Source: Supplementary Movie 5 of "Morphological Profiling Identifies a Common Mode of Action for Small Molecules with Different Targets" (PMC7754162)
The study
The authors use the cell painting assay, which turns images of stained cells into morphological fingerprints, to find compounds whose fingerprints resemble that of the iron chelator deferoxamine. They then follow selected compounds in other assays, including live imaging.

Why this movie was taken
It belongs to a live-imaging series of human osteosarcoma U-2OS cells, one treatment per movie; here probably 30 µM trifluridine, a nucleoside analogue. Propidium iodide (red) in the medium marks dead cells; the grey image is transmitted light. Single panel, IncuCyte S3, field 1.75 x 1.29 mm, scale bar 400 µm. The paper states imaging every 2 h for 72 h; the printed clock runs from 0d 0h 0m to 2d 23h 13m.

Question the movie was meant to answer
How do cell number, division, shape and viability behave over about three days of treatment?

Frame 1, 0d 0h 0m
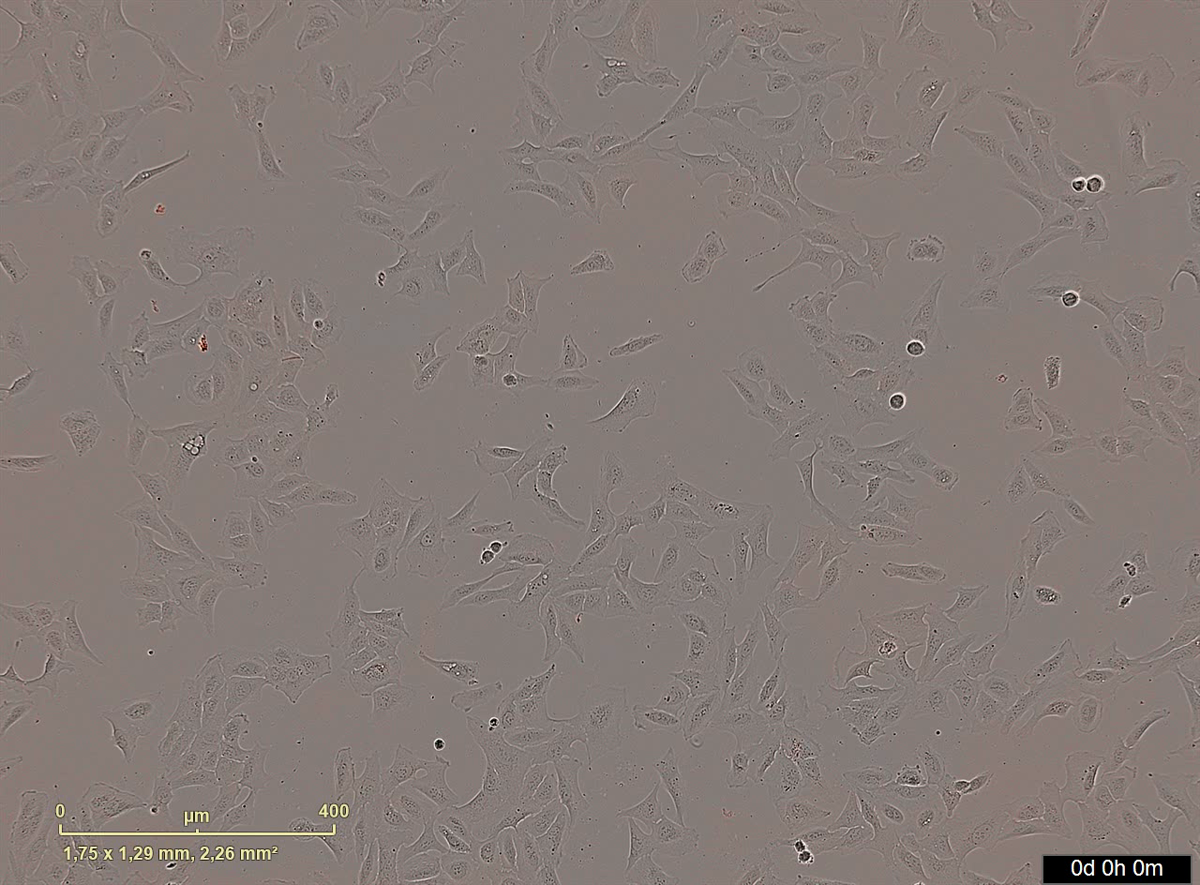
U-2OS osteosarcoma cells grow attached to the substrate, crawl into open space, and in other work double roughly once a day. To divide, a cell loosens its adhesions, rounds up, splits and respreads, so rounded cells and pairs give a rough readout of mitosis. Propidium iodide enters only cells whose plasma membrane has failed, so it reports late death and misses arrest or early apoptosis.

If the treatment is trifluridine, it should act through S phase. Thymidine kinase phosphorylates it; the monophosphate inhibits thymidylate synthase, perhaps only transiently, and the triphosphate is built into DNA (PMC4853717). U-2OS cells keep wild-type p53, so replication stress could arrest them through p21 while they continue to grow in size, or could kill them. The movie can help separate these outcomes by following number, rounding, spread area and dye uptake.

At the start the population looks healthy and subconfluent: flat spindle-shaped and polygonal cells, with nuclei and nucleoli visible, form loose patches, and roughly two fifths of the substrate is free of cells. About ten refractile round cells and pairs are probably in or just leaving mitosis, though small dark ones may be dying, and a few cells already carry clusters of vacuoles. Propidium iodide is nearly absent even from shrunken, refractile bodies, so the dye may not yet have reached the cells and baseline death cannot be read. No drug effect can be read either.

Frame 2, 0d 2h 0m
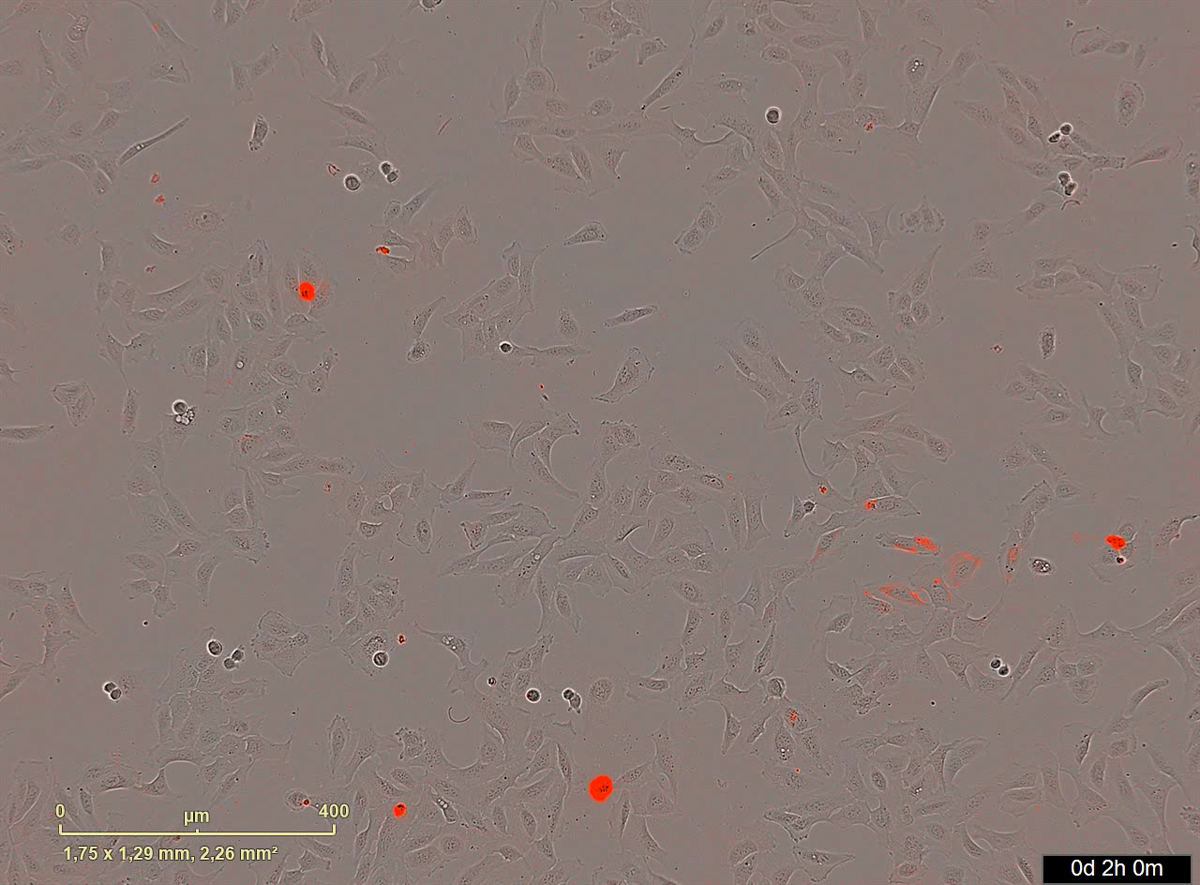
The U-2OS cells are still dividing: refractile round cells and tight pairs are more numerous and more scattered. In one patch, a tight round pair now sits about where a flat cell was two hours ago, so that cell probably rounded up and divided in the interval. If trifluridine is present, this would be expected, because cells already past S phase could finish mitosis. Most cells keep their shape and spread area.

Propidium iodide signal has also risen, but much of the step is probably dye reaching cells that were already dead: at least two bright bodies lie on small refractile bodies that were unlabelled at the start, and the solvent-control movie shows the same jump between its first two frames. Other positive bodies have probably just settled. One cluster is less clear: its cells stay flat and spread, with signal in patches around the nucleus or along the edges while the nucleus stays largely dark. Membrane failure would normally light the nucleus. These cells lie beside a vacuolated, probably dying cell from the first frame, so they may carry its debris. No drug-induced killing wave can be inferred.

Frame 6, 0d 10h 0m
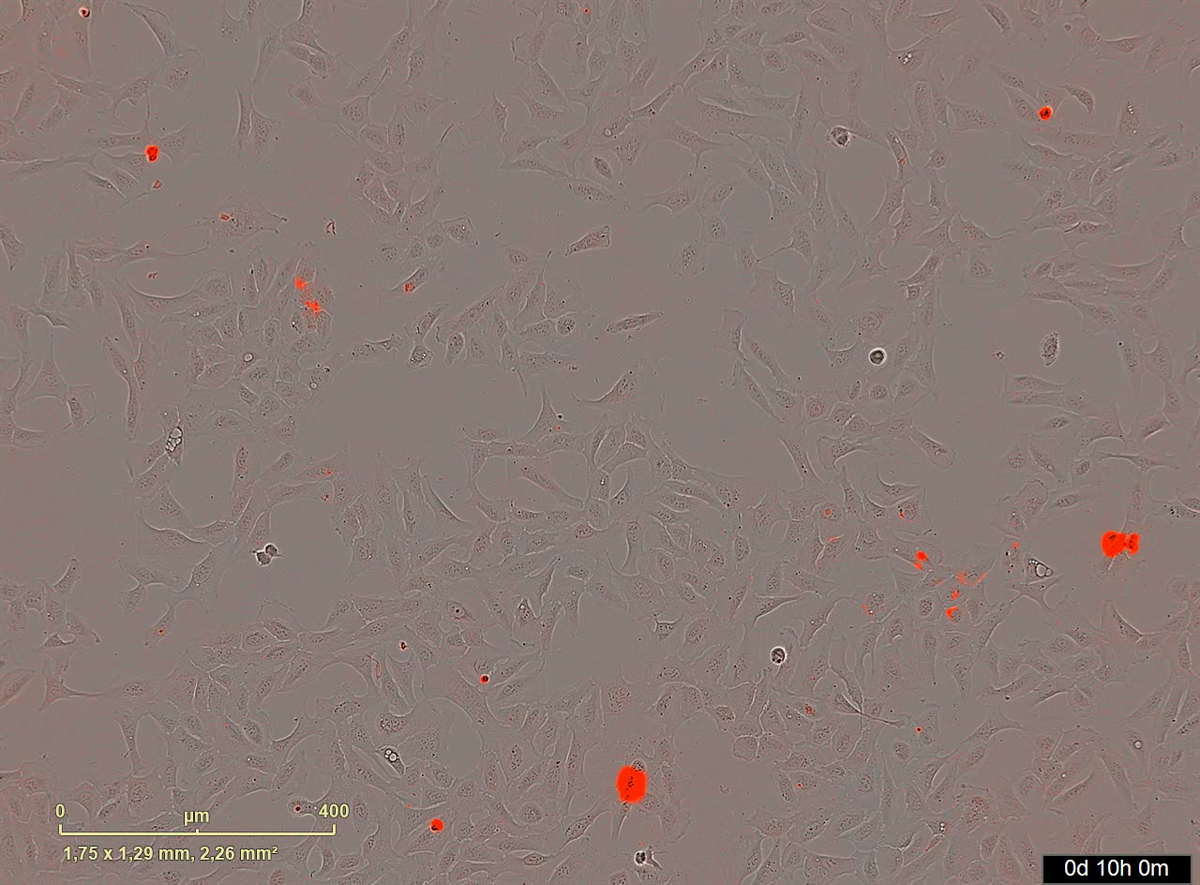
The U-2OS cells keep dividing for a few hours, then entry into mitosis falls away. Rounded cells and tight pairs stay common through 4 to 6 h, with roughly a dozen or more per field, but only about five remain at 8 and 10 h, while the solvent-control movie still shows around twenty. The earlier pairs have mostly flattened into daughters, and the cell-free area falls from about 40% to 28%. This fits a block before mitosis: cells already in G2 probably finish dividing, while those caught in S phase fail to follow, as trifluridine would predict. The delay also carries information. In the doxorubicin and topotecan movies of the series, identified by file order, rounded cells are already scarce by 4 to 6 h, as if cells in G2 were stopped too; in the deferoxamine movie they stay common to 10 h.

Death is not the cause, because only a few compact propidium iodide-positive bodies have been added and most cells stay flat and intact. In the oddly labelled cluster, a dividing pair appears at 6 h and is no longer round by 8 h, while the edge signal gathers into clumps near nuclei that remain dark. Viable cells probably bound and internalised dye-bearing debris, strengthening the earlier reading.

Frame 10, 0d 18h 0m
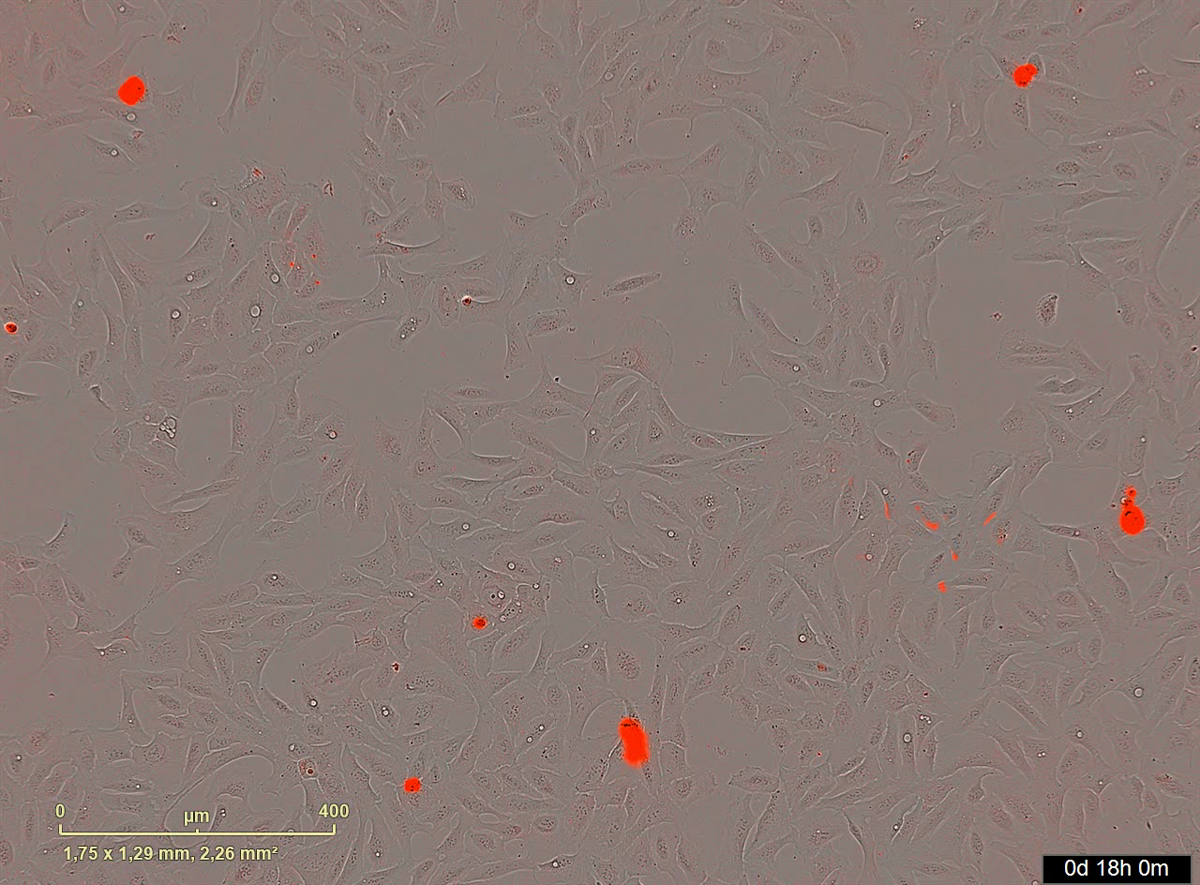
Mitotic entry stays shut down and falls further, which favours an upstream block. Two tight pairs at 12 h, two round cells at 14 h and one at 16 h are the last clear candidates; at 18 h almost none remain, whereas the solvent-control movie still shows about twenty round cells and pairs at that time. The U-2OS cells stay flat, with visible nucleoli, and go on occupying the substrate without dividing: the cell-free area shrinks from about 28% at 10 h to 19% at 18 h, so viable cells are spreading or growing while probably held in S or G2. In other p53-wild-type cells trifluridine activates p53 and p21 and holds cells in G2 (PMC4853717); here that is plausible but not shown, and other replication blockers could look the same.

Death remains sporadic: propidium iodide signal grows in two existing bodies, but new ones are few. In the oddly labelled clusters the dye fades or narrows into streaks while the cells stay spread, as expected if debris is being processed.

From about 16 h, small refractile, dye-negative spheres appear over many cells, rare at 14 h and at least twenty by 18 h. They may be vacuoles, a possible stress response, or attached debris.

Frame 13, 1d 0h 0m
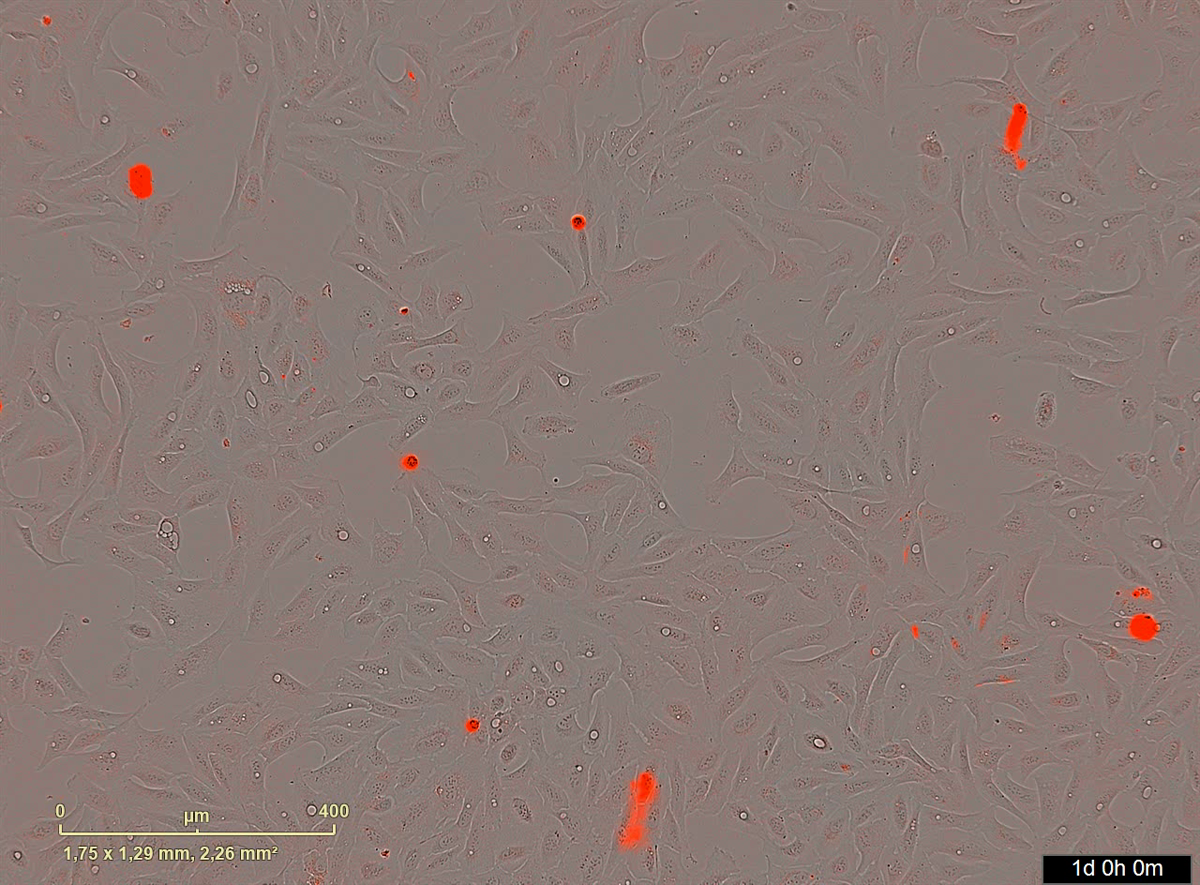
The U-2OS arrest holds to the end of the first day, while a small number of cells die. Only one convincing large round cell appears, at 20 h. It is gone by 22 h without a clear daughter pair, so it could have respread or detached. Most cells remain flat, and they keep closing the gaps: the cell-free area falls from about 19% to 15% although almost nothing divides, so the arrested cells are broadening as they spread, and probably growing.

One death can be followed: a shrunken, blebbing, dye-negative cell at 20 h is a compact propidium iodide-positive body by 22 h, suggesting apoptosis followed by loss of membrane integrity. Two other shrunken, fragmented, dye-negative objects appear at 22 h and cannot be found at 24 h, so dying cells may detach and go uncounted. Such deaths are still too few to explain the lack of division.

The refractile spheres have become more prominent, and some are now large ovals beside nuclei. Growth within living cells favours fluid-filled vacuoles over attached debris, perhaps a stress response involving macropinosomes or swollen endolysosomes; transmitted light cannot tell which.

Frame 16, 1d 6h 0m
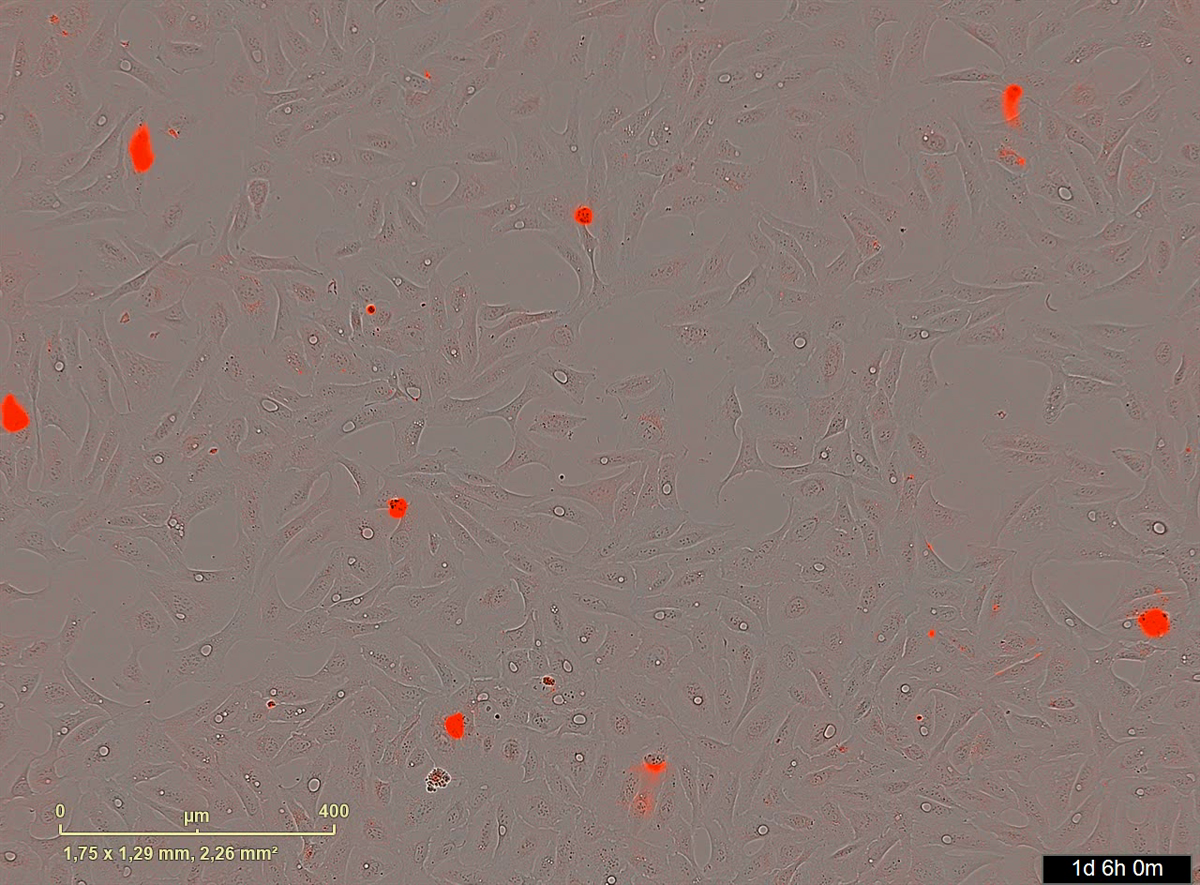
The U-2OS arrest continues into the second day: no convincing mitotic pair appears, while the solvent-control movie at 30 h still shows some thirty round cells and pairs. Nucleoli stay distinct and the gaps go on narrowing slowly, so the cells still spread or grow. A persistent S- or G2-phase block still fits, though the drug remains unproven.

The vacuoles are dynamic, which strengthens the reading that they belong to living cells. Single refractile ovals beside nuclei are now common, and many enlarge between 24 and 30 h. Yet one cell carrying a row of vesicles at 24 h has lost them by 28 h while staying spread, and another's cluster shrinks; that second cluster was already present in the first frame, so the treatment need not have caused it. Fusion, emptying or collapse could each explain these changes, so vacuolation does not necessarily commit a cell to death.

Death remains sporadic. One cell becomes granular by 28 h and breaks into a cluster of blebs by 30 h, with little propidium iodide, probably apoptosis caught before membrane failure. Existing dye-positive bodies enlarge or fill in, while one streak fades. The large positive body at the field edge has moved inward, so it is not a new death. The body that turns spindle-shaped is probably being pulled or carried by a living neighbour.

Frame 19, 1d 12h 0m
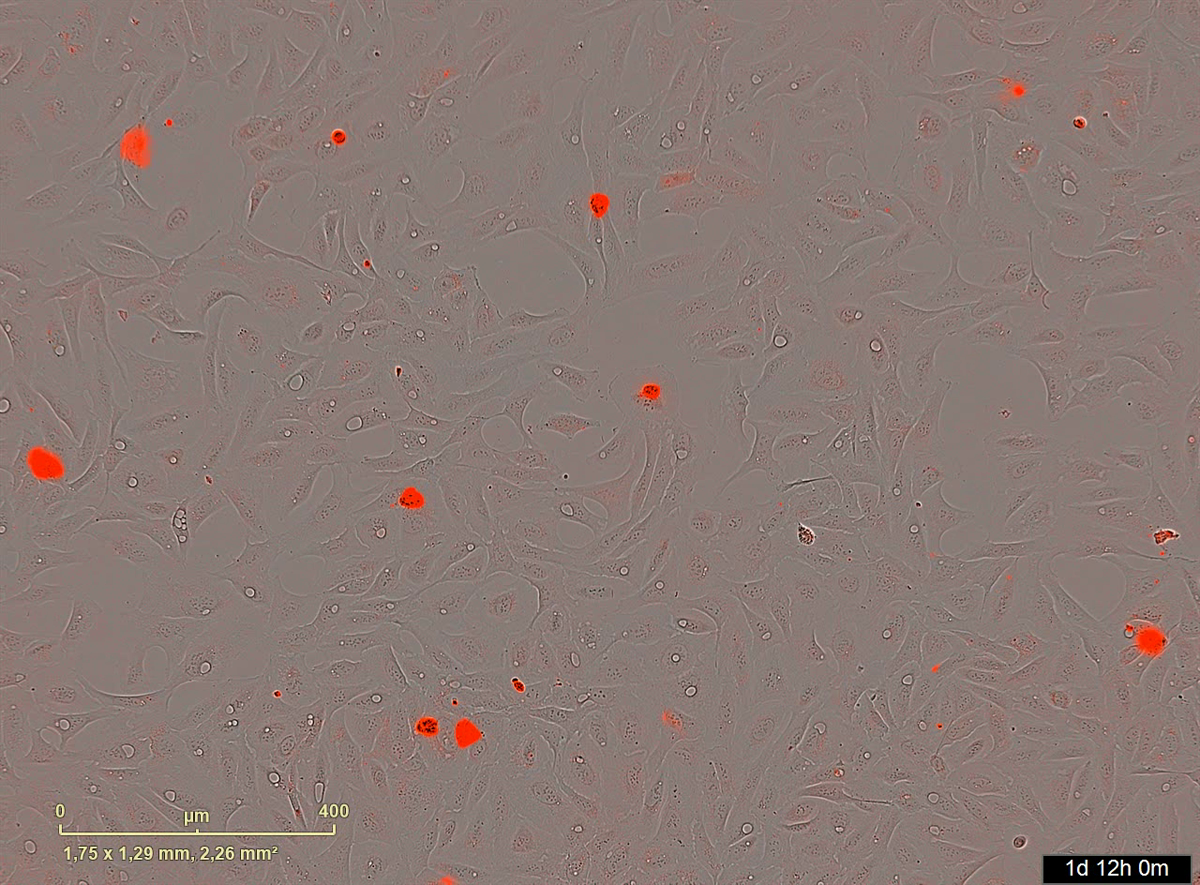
Arrest holds in the U-2OS population, but cells now die somewhat more often. No convincing mitotic pair appears and nucleoli remain distinct, so number is no longer being replenished; even so the cells cover still more of the substrate, leaving about 10% free at 36 h, which points to broadening of arrested cells. Unresolved replication damage could be pushing a minority past arrest into apoptosis, although the movie does not show the trigger.

The cell that was blebbing at 30 h confirms the earlier reading: it compacts and takes up propidium iodide by 32 h, then stays positive. Two other cells are shrunken by 32 h and become clearly positive over the following hours. By 36 h another blebbing, still largely dye-negative cell has appeared, along with a few small refractile bodies. This is a handful among hundreds, not a killing wave.

Older dye signals fade or shrink, probably through DNA loss, dispersal or clearance, so the total dye signal at any moment undercounts cumulative death. Single perinuclear vacuoles remain widespread in flat, dye-negative cells. The cell that has carried a vesicle cluster since the first frame narrows around it, still dye-negative, so its vacuolation is neither new nor rapidly lethal.

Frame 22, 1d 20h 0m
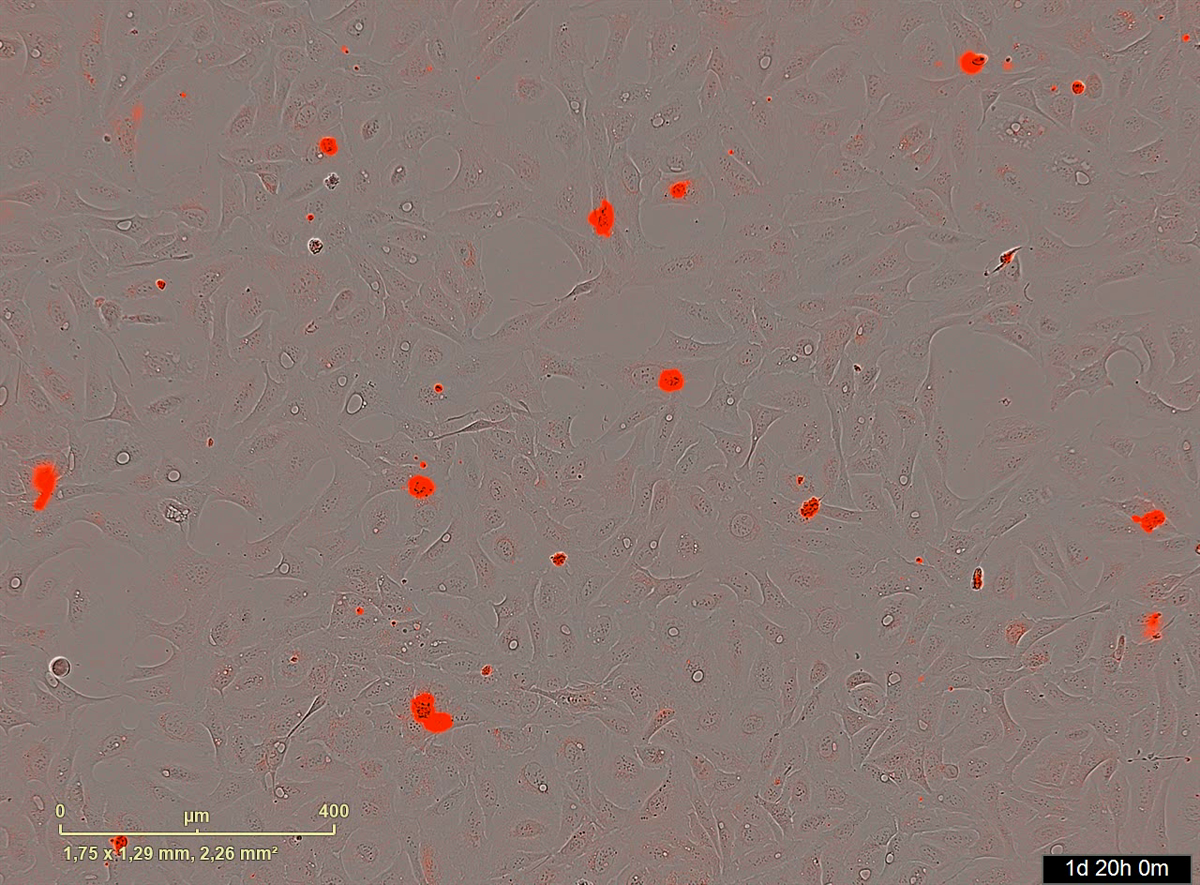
The arrested U-2OS population is now losing cells faster, with several deaths overlapping between 40 and 44 h, though most cells stay flat with clear nucleoli and leave under 10% of the substrate free. The cell blebbing at 36 h takes up propidium iodide by 38 h and stays positive, repeating the sequence expected of apoptosis followed by membrane failure. A flat, faintly labelled cell instead becomes a compact, bright body by 38 h, with no blebbing stage caught. By 44 h further positive bodies have appeared, and two granular, blebbing cells near one another are still largely dye-negative. Unrepaired replication damage is a plausible trigger, but the movie does not show it.

Old signals still fade as new ones arise, and two dead bodies become joined, probably moved by living neighbours.

Small spherical vacuoles become rarer across the population, so cells are probably emptying, fusing or digesting them rather than dying of them. The vesicle cluster carried since the first frame stays compact and dye-negative, pressed against spread neighbours; at 44 h its own cell body can no longer be separated from theirs, so whether that cell survives is unclear. One large, dye-negative round cell appears at 44 h; it could be a rare mitosis or a detaching cell.

